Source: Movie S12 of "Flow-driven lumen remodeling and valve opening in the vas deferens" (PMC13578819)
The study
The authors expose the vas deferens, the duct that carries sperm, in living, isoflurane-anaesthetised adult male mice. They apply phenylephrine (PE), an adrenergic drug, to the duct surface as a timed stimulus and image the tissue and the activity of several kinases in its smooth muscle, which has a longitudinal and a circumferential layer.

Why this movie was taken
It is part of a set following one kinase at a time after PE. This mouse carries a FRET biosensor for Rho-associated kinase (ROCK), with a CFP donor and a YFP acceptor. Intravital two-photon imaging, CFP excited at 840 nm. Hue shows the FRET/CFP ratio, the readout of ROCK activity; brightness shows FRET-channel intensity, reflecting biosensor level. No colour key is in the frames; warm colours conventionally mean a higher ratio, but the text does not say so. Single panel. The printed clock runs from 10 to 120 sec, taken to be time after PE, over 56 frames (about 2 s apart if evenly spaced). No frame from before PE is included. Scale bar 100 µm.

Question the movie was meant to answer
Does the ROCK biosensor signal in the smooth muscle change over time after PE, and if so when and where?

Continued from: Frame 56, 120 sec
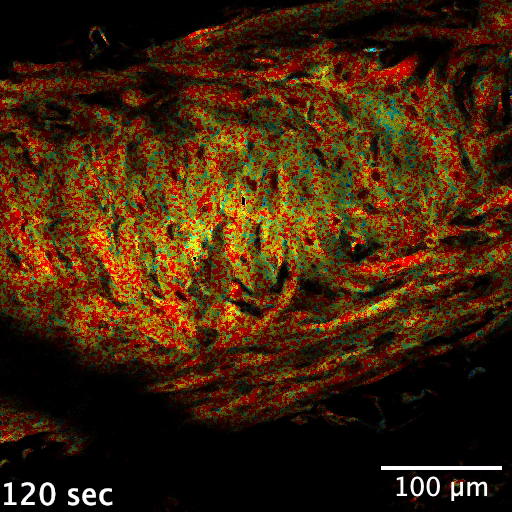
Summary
The vas deferens propels sperm by contracting its longitudinal and circumferential smooth muscle. PE mimics sympathetic noradrenaline: α1-receptors raise calcium, while RhoA–ROCK restrains myosin phosphatase and sustains force. Mouse vas deferens expresses ROCK-2, and ROCK inhibitors reduce its contractions to PE [PMC3749770].

Across the wall, the ROCK readout climbs gradually. At 10 sec about 18% of the muscle area reads high, by 40 sec about 32%, by 64 sec 45%, by 92 sec 51% and at 120 sec 54%. Both probable layers take part from the first 10–20 s. The central patch gains early, levels off by about 30–42 sec and slips back after about 72 sec, while its surroundings keep rising.

Meanwhile the segment travels a net 90–110 µm along the duct, with abrupt backward steps at 62–64 sec (about 20 µm) and 72 sec (about 12 µm), and nearly stops by 120 sec. In the section, the muscle first spreads by about 8% both along and across the duct, until about 60–70 sec, then draws back by about 2–4%. Contraction elsewhere probably pulled or turned the segment, but rolling, depth change and shifts of the preparation also fit.

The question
Partly answered. If warm colours mean a higher ratio, the ROCK biosensor signal rises in both probable muscle layers from the start of the recording, fastest before about 45 sec, and flattens after about 90–100 sec. Longitudinal bundles end highest (about 65–72% of their area), transverse muscle toward the far ring-like structure lowest (about one-third). There is no clear travelling wave or return to the 10 sec pattern. The rise also appears when tissue of equal brightness is compared, so brightness alone does not produce it.

The movie cannot show when the response began or that PE caused it, because it has no pre-PE frames or vehicle control. The companion PKA and ERK movies after PE also drift toward warm colours, so they are no negative control. The PKA segment does so while almost still, and in the ERK movie neighbouring cells differ sharply, so neither sliding nor uniform donor bleaching accounts for every such rise. Bleaching, greater CFP loss with depth and section change remain open here. Near the top of the colour range, a further rise could also be hidden.

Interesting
First, the layers may differ in how long they keep rising. Longitudinal bundles near the vessel go from about one-quarter high at 12 sec to nearly three-quarters, while much transverse muscle stops far lower. This could reflect receptor density, drug access from the surface or depth-dependent optics; confidence is moderate for the difference, low for its cause. Volumetric imaging with layer masks and a phospho-dead or ROCK-inhibited control would test it.

Second, the brightest cells beside the cleft rise and then fall: over half of this tissue reads high at 76 sec but under a third at 112–118 sec, while the rest of the wall stays high. They may deactivate early, but saturation or different cells entering the section are serious alternatives; confidence is low. Lower laser power with cell tracking would help.

Third, the adventitial vessel and far ring-like structure separate by about 20 µm along the duct, mostly by 62 sec, and stay apart. The muscle between the cleft and that structure lengthens by about 7% and then returns to its starting length by about 100 sec. Contraction elsewhere may stretch the segment before it shortens again, possibly influencing ROCK mechanically; the vessel sliding over the muscle or a tilting section could also do this. Wide-field strain mapping, plus passive stretch without PE, would test it.

